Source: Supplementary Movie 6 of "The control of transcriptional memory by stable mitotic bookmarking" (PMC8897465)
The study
The authors ask whether GAF, a DNA-binding transcription factor, affects how genes switch on again after mitosis in the fast, synchronous nuclear cycles (nc) of the living fly embryo.

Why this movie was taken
It shows an embryo whose maternal GAF supply was reduced by RNAi (UASp-shRNA-GAF driven by mat-alphaTub-Gal4 and nos-Gal4, at 25 °C); an RNAi-white embryo is the control, in a separate movie. Red is His2Av-mRFP (histone, marks nuclei). Green is MCP-eGFP, which binds 24 MS2 repeats inserted into one copy of the scylla gene, so a bright green dot in a nucleus can report a site of scylla transcription. Single panel, confocal; the methods give 21 planes 0.5 µm apart, one stack every 5.45 s. A clock and the nuclear cycle are printed in some frames; the last reads 50:08 min, nc14. The first frame has no clock. Scale bar 10 µm. The view is probably ventral, but this is not certain.

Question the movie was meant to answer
With GAF reduced, when and in which nuclei do scylla transcription dots appear, and how do the nuclei look and behave over time?

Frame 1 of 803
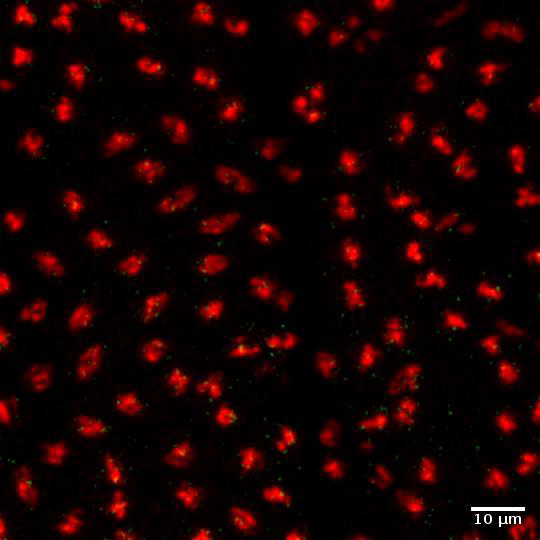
This is a syncytial fly embryo: nuclei share one cytoplasm beneath the surface and divide nearly synchronously, without membranes between them. Mitosis condenses the chromosomes and halts transcription, so each short interphase must restart its genes. GAF binds GA-rich DNA, helps open chromatin, and is known to stay at some sites through mitosis. With maternal GAF reduced, the experiment asks whether scylla restarts normally. As nascent scylla RNA carries MS2 loops, MCP-eGFP should gather into one bright spot per active nucleus, since only one gene copy is tagged.

Chromatin is condensed now: the His2Av masses are lobed, bright and about 5 µm long rather than smooth and round, so the nuclei are in mitosis, probably around metaphase. Roughly 100 of them in a field about 100 µm wide suits the division of nc12. Scylla transcription is not evident: faint MCP-eGFP specks lie several to a nucleus and also in the cytoplasm, more like unbound protein or noise than a transcription site. Nuclear spacing is already uneven, with a sparse band through the middle and tight clusters, including one of three small masses. Disordered nuclei are reported in other embryos lacking maternal GAF [PMC8079149], so reduced GAF may have disturbed earlier divisions, though this is a guess for one embryo.

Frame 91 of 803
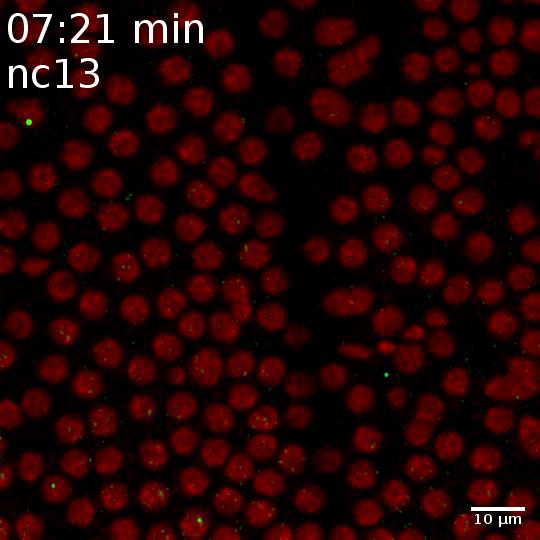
The nuclei have finished nc12 mitosis and rebuilt interphase nc13 nuclei. By 00:38 compact daughter masses about 3 µm across had replaced the condensed chromosomes; they then swelled steadily to roughly 5 µm by about 05:10. His2Av dimmed to nearly half over the same time, as expected when chromatin decondenses in a larger volume.

Some sister chromatin did not separate cleanly. One touching pair at 00:38 merged into a single oversized nucleus, with a small body beside it, probably a micronucleus. Other nuclei are elongated, joined or tiny. Disordered nuclei and anaphase bridges are known from embryos lacking maternal GAF [PMC8079149], so segregation errors fit GAF depletion, though imaging stress could contribute.

Scylla transcription has hardly begun. A bright MCP-eGFP spot appears at one nucleus's edge by 06:05 and persists, and two other nuclei now carry weaker spots. Another bright spot lies between nuclei, so it may not report transcription. Most nuclei still show only faint specks. An RNAi-white control embryo already holds one to two dozen lasting spots at this clock time, so restart looks late here, although one embryo of each kind cannot prove it.

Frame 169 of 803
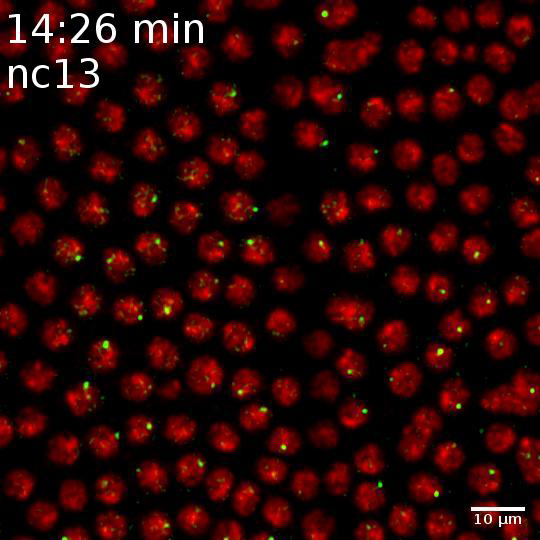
Scylla transcription switches on across the field late in nc13, nucleus by nucleus rather than in unison. Bright MCP-eGFP spots stay rare until about 09:43, number several by 10:48, then multiply quickly; by 14:26 a quarter to a third of nuclei carry one. Staggered onset suggests that each promoter starts by chance once permissive. The whole rise comes late: lasting spots pass ten at about 11 min, against about 6 min in the RNAi-white control embryo, which levels off by about 12 min. That fits slower reactivation with reduced GAF, but it compares single embryos under different display settings. Active nuclei now matter because their daughters can be tested for faster reactivation in nc14.

His2Av becomes brighter and clumpier, most clearly after about 10:48, perhaps from histone import, early chromatin compaction, or both. The faint nuclear specks also multiply, so weak spots remain ambiguous.

Several small, misshapen bodies leave the imaged layer by about 12:04, probably sinking inward, as damaged nuclei do in other fly embryos. Some oversized nuclei persist and show spots, so abnormal nuclear shape does not prevent transcription.

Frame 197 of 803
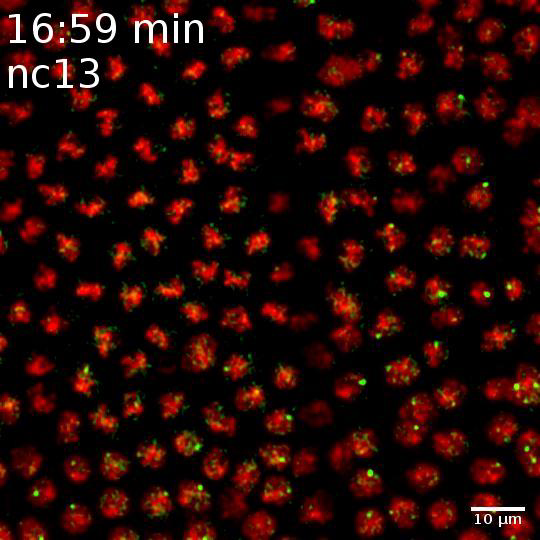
The embryo is entering mitosis as a wave, and scylla transcription is shutting down with it. His2Av chromatin clumps from about 15:42, then contracts into irregular masses, some bar-like by 16:59 as if nearing metaphase. Nuclei toward the clock-label side lead, while those by the scale bar remain round, so neighbouring regions differ by a minute or more. In other fly embryos such waves come from Cdk1 activation spreading through the shared cytoplasm.

Bright MCP-eGFP spots persist into early condensation, then fade nucleus by nucleus; they are nearly gone in the leading region but remain in lagging nuclei. Condensing chromatin probably stops new initiation while the last transcripts finish and leave.

The fine MCP-eGFP specks instead multiply as condensation starts, then spread around the chromatin, so they follow mitotic entry rather than scylla activation. Loosening nuclear envelopes may release MCP-eGFP.

One oversized nucleus stays broad while neighbours compact, perhaps because it carries extra chromosomes or lags.

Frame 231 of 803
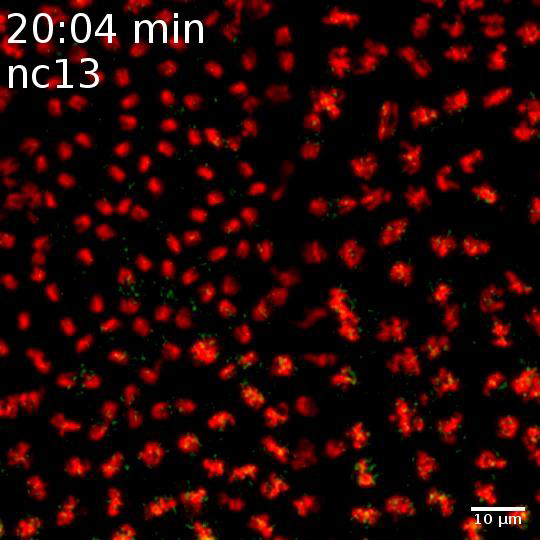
The leading region has passed the metaphase-to-anaphase switch: sister chromatids let go and move apart. Its plates still look unsplit at 18:26, but pairs are separating by 19:09, and by 20:04 compact daughters about 3 µm long stand well apart. Anaphase probably follows APC/C activation, which frees separase and destroys cyclin B. Across the sparse band, most nuclei still hold plates or irregular masses, a lag of about a minute or more. The transition is quite abrupt there, so the thinned band may hinder spread of the mitotic signal, though this is a guess.

The last bright MCP-eGFP spots fade in lagging nuclei by about 18:26 to 19:09, and no daughter shows one, so scylla is silent across the field. Fine specks now lie largely between separated chromatin, consistent with unbound or aggregated MCP-eGFP in the cytoplasm.

The oversized nucleus has condensed but remains one bright mass while many neighbours have split. A joined, multilobed chain also remains unseparated, so inherited chromosome errors probably impair or delay this division.

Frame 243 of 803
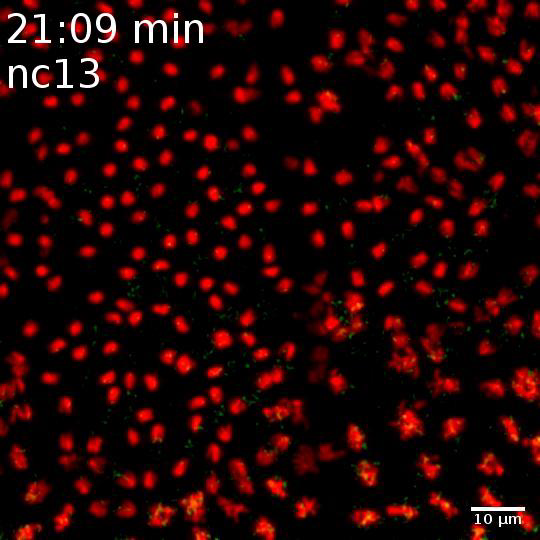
The anaphase wave crosses the sparse band and keeps moving toward the scale-bar corner. The region beyond the band splits mostly between about 20:15 and 21:00, and only nuclei near that corner still hold unsplit plates, over two minutes behind the leaders. The thinned band therefore did not stop the mitotic signal, though it may have slowed it. Leading daughters become rounder and smoother but hardly swell, which suits telophase before chromatin decondenses.

The oversized nucleus was late rather than blocked, correcting my earlier emphasis: it stretches by 20:15, splits by 20:37 and leaves two unusually large daughters. That supports extra chromosomes segregated by a working bipolar spindle. The multilobed chain instead breaks into a tangled cluster, probably through multipolar or entangled segregation, and a few other clumps remain joined.

Scylla stays silent, with no persistent bright MCP-eGFP spot in any daughter; specks linger between separating sister sets, probably in cytoplasm around the spindle midzone.

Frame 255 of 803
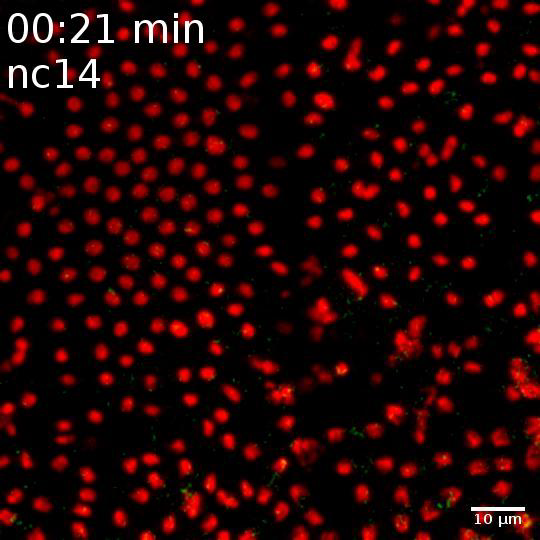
The leading daughters are leaving mitosis and rebuilding nuclei, while the last plates, near the scale-bar corner, complete anaphase. Between about 21:42 and 00:21 of nc14, leading chromatin becomes rounder, dimmer in His2Av and slightly larger, about 3.3 µm, so decondensation and nuclear import are probably beginning. The paired large daughters stay brighter than their neighbours, which fits extra DNA.

The shared cytoplasm starts to flow: late-dividing nuclei travel about 5 µm toward the region that divided first, and those between about 3 µm, while the leaders shift only about 2 µm sideways. The layer is therefore being pushed together behind the mitotic wave. Spindles elongating among the late nuclei may do the pushing; collective displacements that follow the anaphase wave are known from other fly embryos [PMC3813724].

Several multilobed clumps in and beyond the sparse band remain joined even as nearby chromosomes separate, so these failures look local rather than a block to mitotic exit.

Scylla remains silent: small MCP-eGFP specks flicker without persisting, and fewer surround the leading nuclei. One nc14 clock covers nuclei that split over two minutes apart, so reactivation times will partly reflect the wave.

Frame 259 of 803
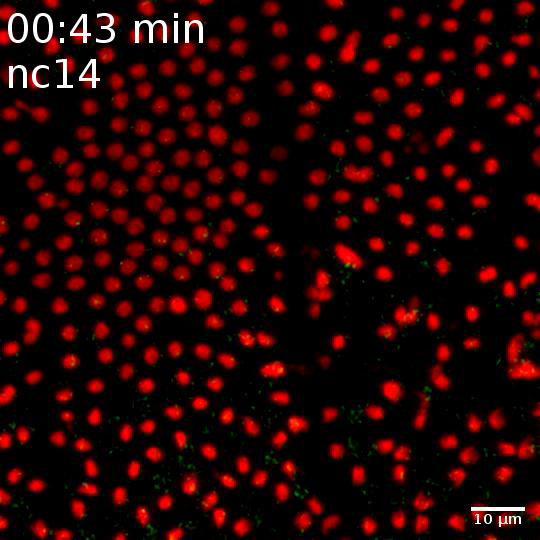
The leading nuclei continue rebuilding, with rounder chromatin and dimmer His2Av, while trailing daughters across the sparse band stay compact and bright. This fits decondensation spreading in the order the nuclei divided.

The shared cytoplasm is still flowing: between these frames nuclei in the middle of the field and beside the band shift about 3.5 to 5 µm, against under 2 µm among those ahead of them, so the leading array is packed more tightly. The second half of that shift is about twice the first in most of the field, and leading His2Av drops further too, so a time point is probably missing and the pace should not be read as a burst. Pushing by late telophase spindles is still a plausible cause, but contraction or recoil of the cortical cytoskeleton could do the same.

Some abnormal chromatin is partly resolving. One chain I called joined now looks like two neighbouring bodies, and other clumps shrink as their dim pieces fade, probably by moving below the imaged layer. A thin His2Av thread links two leading-side daughters, as expected of a chromatin bridge from incomplete sister separation.

Scylla reactivation is not evident: faint specks inside nuclei do not persist, and MCP-eGFP clusters lie mainly between late-dividing nuclei.

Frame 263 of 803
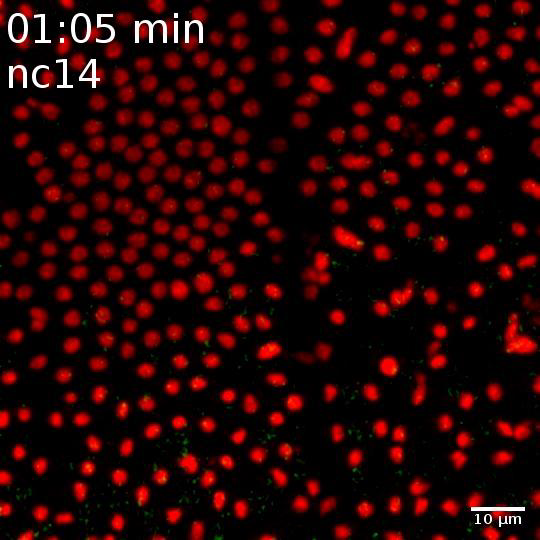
The shared cytoplasm is still carrying nuclei toward the region that divided first. Near the sparse band they travel about 3 to 5 µm in 22 s, against roughly 2 µm among the leaders, so the leading array packs more tightly. The flow outlasts visible sister separation, so spindle elongation is a less complete explanation than I suggested; relaxation of the actomyosin cortex after mitosis probably contributes.

Nuclear rebuilding now reaches further across the band, where daughters look rounder and somewhat less intense in His2Av, while those near the scale-bar corner stay compact. Larger errors persist: the big clump at the far edge remains joined, and the leading-side bridge still links its two daughters, now bowed as they shift together. One rod-like remnant shortens, perhaps by retracting or tilting out of the imaged layer.

Scylla remains silent: specks over nuclei change between time points, and MCP-eGFP clusters persist mainly between late-dividing nuclei, consistent with cytoplasmic protein.

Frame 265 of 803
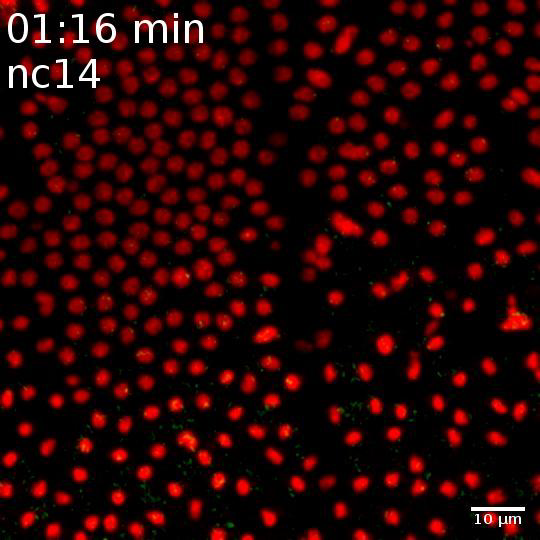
The shared cytoplasm keeps carrying nuclei toward the region that divided first. Late-dividing nuclei travel about 3.5 to 4 µm between these frames, against about 2 µm both among the leaders and at the far end across the sparse band. That gradient argues against simple drift of the embryo and means the surface layer is still compressing toward the earliest-dividing region. The step looks like a surge, since it exceeds the recent 2 µm, but every region's step lengthens by a similar factor and leading nuclei also lose several times more His2Av than in the neighbouring steps. A time point is probably missing, so the real pace need not have changed and the step does not favour cortical contraction over spindle pushing.

Nuclear rebuilding advances with His2Av dimming among the leaders and beside the band, while late nuclei stay bright. The leading-side bridge and far-edge clump survive, so their chromatin remains physically linked.

MCP-eGFP clusters between late sister nuclei move along with them, consistent with cytoplasmic protein held near spindle remnants. One large nucleus gains a sharper spot at its edge, but this single appearance does not establish scylla reactivation.

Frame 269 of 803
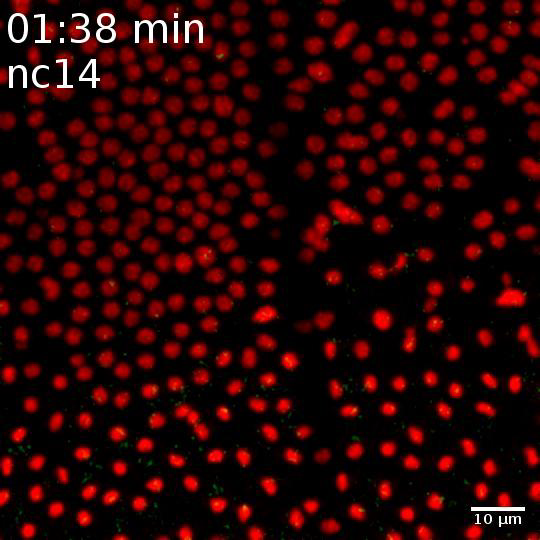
The embryo keeps carrying its youngest nuclei toward the first-dividing region at a steady pace. Late-dividing nuclei move about 2.1 to 2.6 µm in each 11 s step, against roughly 1.3 µm among the leaders and 1.1 µm at the far end. The flow is therefore sustained and graded rather than a single kick, and the leading array goes on packing more tightly; late spindles and the actomyosin cortex both remain plausible drivers.

Nuclear rebuilding spreads behind the mitotic wave: daughters around the band round up and lose His2Av intensity, as expected of decondensation, while those near the scale-bar corner stay compact. Some entangled chromatin resolves. A lobed clump among the late nuclei opens into two neighbouring bodies, and the far-edge clump's side arm becomes a separate small body, perhaps a future micronucleus.

Scylla remains silent. The large nucleus loses its sharp spot, and another bright signal across the band disappears within 11 s, too briefly to show sustained transcription. MCP-eGFP clusters thin between several late sisters, probably as spindle remnants disassemble.

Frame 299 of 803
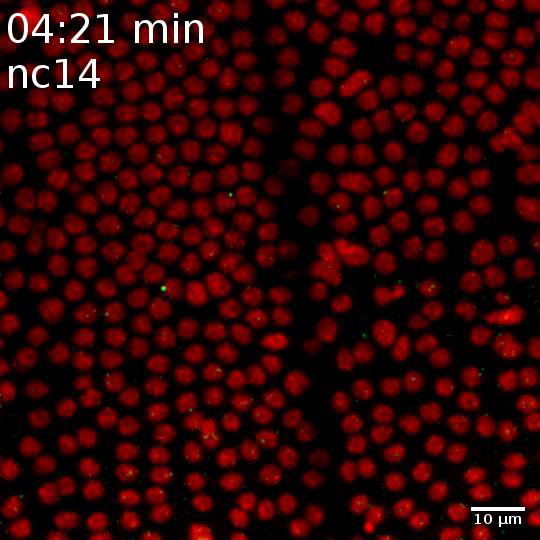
The embryo finishes leaving mitosis, and its shared cytoplasm springs back. Late-dividing nuclei keep moving toward the first-dividing region until about 02:32, by then some 20 µm from where nc14 began, and the whole field has reversed by 02:43. By 04:21 most nuclei lie 8 to 10 µm back, the leaders 6 to 7 µm. The push was strongest among late nuclei, but the return runs at nearly the same pace everywhere, about 1 µm per 11 s. That suits an elastic cytoskeleton loaded by the mitotic wave and then released. Collective back-and-forth movement after anaphase is known in other fly embryos [PMC3813724], and the RNAi-white control embryo shows it with a similar size and timing, so reduced GAF is not needed for it.

Late daughters catch up in nuclear rebuilding, rounding and swelling from about 3 to nearly 4 µm as His2Av dims, so the wave's imprint has mostly faded. The large clump beside the band and the one near the far edge stay joined and brighter than normal nuclei, consistent with unresolved, excess chromatin.

Scylla may be restarting: two sharp MCP-eGFP spots sit at nuclear edges on the leading side, one probably faintly present at 03:48. Their persistence needs checking. Clusters between sisters have largely dispersed, leaving faint specks over many nuclei, perhaps reimported MCP-eGFP.

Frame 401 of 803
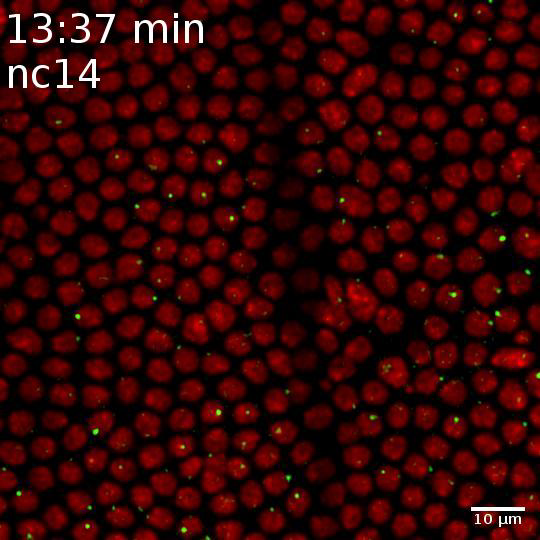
Scylla transcription restarts in earnest, though only in a minority of nuclei. Roughly a dozen bright MCP-eGFP spots are scattered by 05:59, numbers change little until about 08:54, then climb through 12:10 and 13:37, when perhaps one nucleus in six or seven carries one. Spots were rare until about 09:43 in nc13, so the first activations come earlier here, but transcriptional memory needs lineage tracking. The RNAi-white control embryo restarts at about the same time but reaches its full level by about 7 min, with several times more spots, whereas this embryo is still climbing at 13:37. Reduced GAF may therefore slow recruitment of nuclei more than the very first firing, though display settings differ and each condition is one embryo. At least one strong spot, at 07:26, weakens by 08:54, probably reflecting bursts.

The nuclei swell from about 4 to 5 µm as His2Av dims, consistent with import and decondensation in the long nc14 interphase. Most of the field drifts another 5 to 8 µm in the recoil direction, less toward the clock-label edge, slowing late as the array evens out. Dim nuclei now show within the band, so it is probably partly a depression with deeper nuclei rather than simply empty. Joined clumps and the small body beside the far-edge clump persist, supporting lasting segregation damage.

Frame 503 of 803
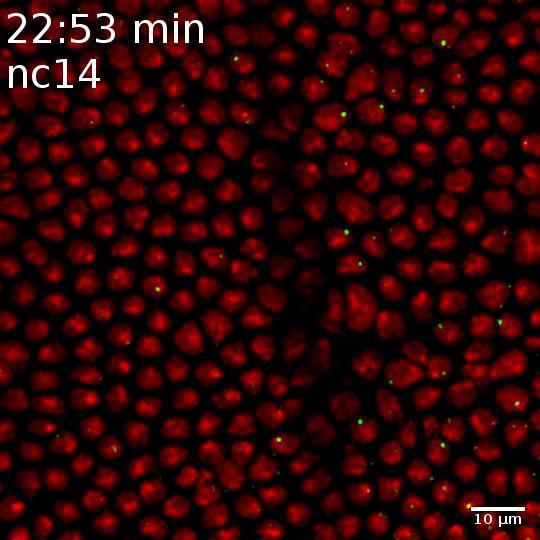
Scylla transcription peaks and then recedes, while nc14 chromatin reorganises. Bright MCP-eGFP spots are most numerous around 16:50, remain widespread to 18:20, thin out from 19:48, and by 22:53 number perhaps 15 to 20, mostly across the sparse band. On the first-dividing side of the band nuclei fall nearly silent: bright spots drop from about one nucleus in six at the peak to one in fifty, against one in three to one in ten across the band. His2Av stays strong on both sides, so loss of imaging depth alone is an unlikely cause. Division order does not explain it either, because nuclei on that side that divided late fade as early as the leaders. A regional difference in initiation, perhaps from embryo patterning, is more likely, but no axis marker is shown.

Most nuclei meanwhile change from evenly filled and round to angular, with one or a few bright His2Av patches, clearest after about 19:48. This fits chromocentre formation, in which repetitive heterochromatin clusters, as known in nc14 embryos, though no heterochromatin marker is shown.

The large clump beside the band and other oversized nuclei persist. A few oversized nuclei still carry spots, so transcription continues despite their abnormal size.

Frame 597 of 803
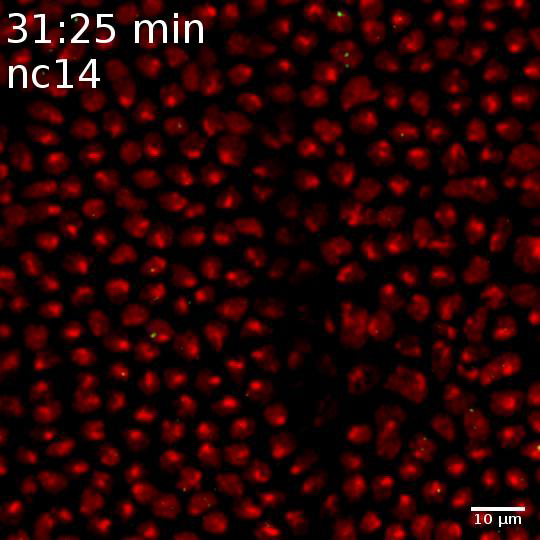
Scylla transcription now shuts down across the field: nuclei beyond the sparse band kept firing longer, then stopped too, so the two sides differ in timing rather than in whether they switch off. They lose most of their bright MCP-eGFP spots between 22:53 and 24:20, and only a few scattered, mostly weak spots follow through 31:25. His2Av stays strong, so defocus is unlikely; probably initiation falls and the remaining transcripts finish and leave, though bleaching or limited MCP-eGFP could hide weak sites. The RNAi-white control embryo also falls quiet in mid nc14, by about 18 to 20 min, so a shutdown is normal and here comes several minutes later.

Heterochromatin clustering continues. In many nuclei the His2Av patches sharpen into one dominant, off-centre patch by about 27:04 to 28:31, suiting chromocentre maturation. Many nuclear outlines also become narrower and less regular, which may reflect elongation along the apical-basal axis as cellularisation begins, but no membrane is shown.

Several oversized nuclei remain diffuse, without one dominant patch, and the clump beside the band looks more lobed. Nuclei in the band fade further, probably as they lie deeper.

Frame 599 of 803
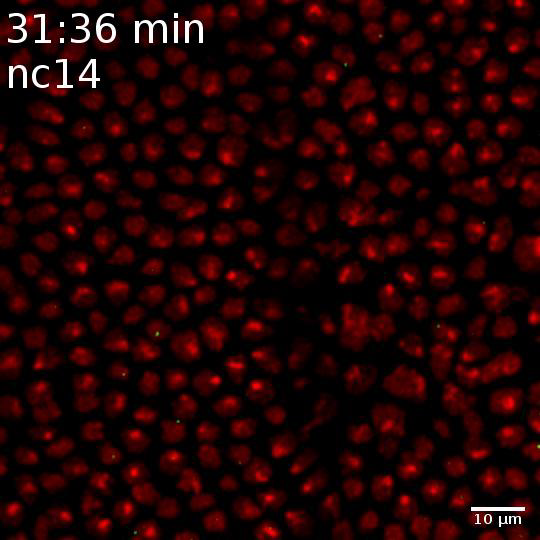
The nuclei probably did not change state in these 11 s; the imaged layer appears to have shifted in depth relative to them. Nuclei hold nearly the same positions, yet many lose their bright His2Av patch at once while some neighbours keep theirs, and chromocentres would not be expected to dissolve that fast or that selectively. In other nc14 embryos chromocentres sit near the apical end of the nucleus, so a slightly deeper view would miss many of them. Dim nuclei and a thin strand of chromatin becoming clearer in the sparse band fit this, and support deeper nuclei there.

Abnormal bodies also change outline: one long oversized nucleus now looks like a broad body above a dim fragment, probably different levels of the same complex chromatin rather than division. The clump beside the band remains joined.

Scylla stays mostly quiet. A few MCP-eGFP spots persist, including one at the far edge, while others weaken or disappear. Depth could explain that, so it is not evidence of further shutdown.

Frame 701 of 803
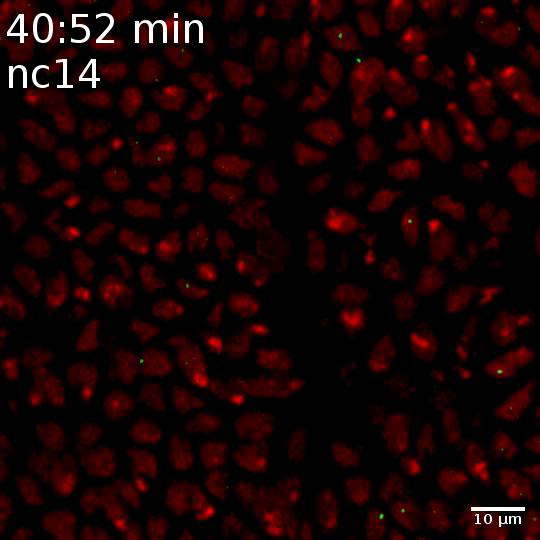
The embryo's surface layer is reshaping, probably as cellularisation proceeds and the sparse band deepens. Nuclei become dimmer, angular and often stretched, most clearly after about 36:09, while the band grows into a nearly empty cleft. Nuclei may be sinking there; an early ventral furrow could do this, but the uncertain view and long-standing gap make local nuclear loss or distorted cellularisation equally plausible.

Chromatin now often shows a dense His2Av patch at one nuclear end, or a compact body about 2 µm across that looks isolated. Tilted nuclei with apical chromocentres would explain many; some could be condensed, dying nuclei. The large clump beside the cleft is transcribing: an MCP-eGFP spot stays on it from 34:41 and brightens strongly by 37:36, so unsegregated chromatin can still express scylla. From about 38:20 the clump comes apart in view into a bright, curved body and a fainter lobed neighbour, and by 40:52 the bright part is a compact mass; collapse or sinking of part of it could explain this.

Scylla otherwise persists at a low level: scattered spots brighten around 36:09 to 37:47, and a handful to ten remain by 40:52. Changing active sites suggest intermittent bursting, so the shutdown I described was incomplete.

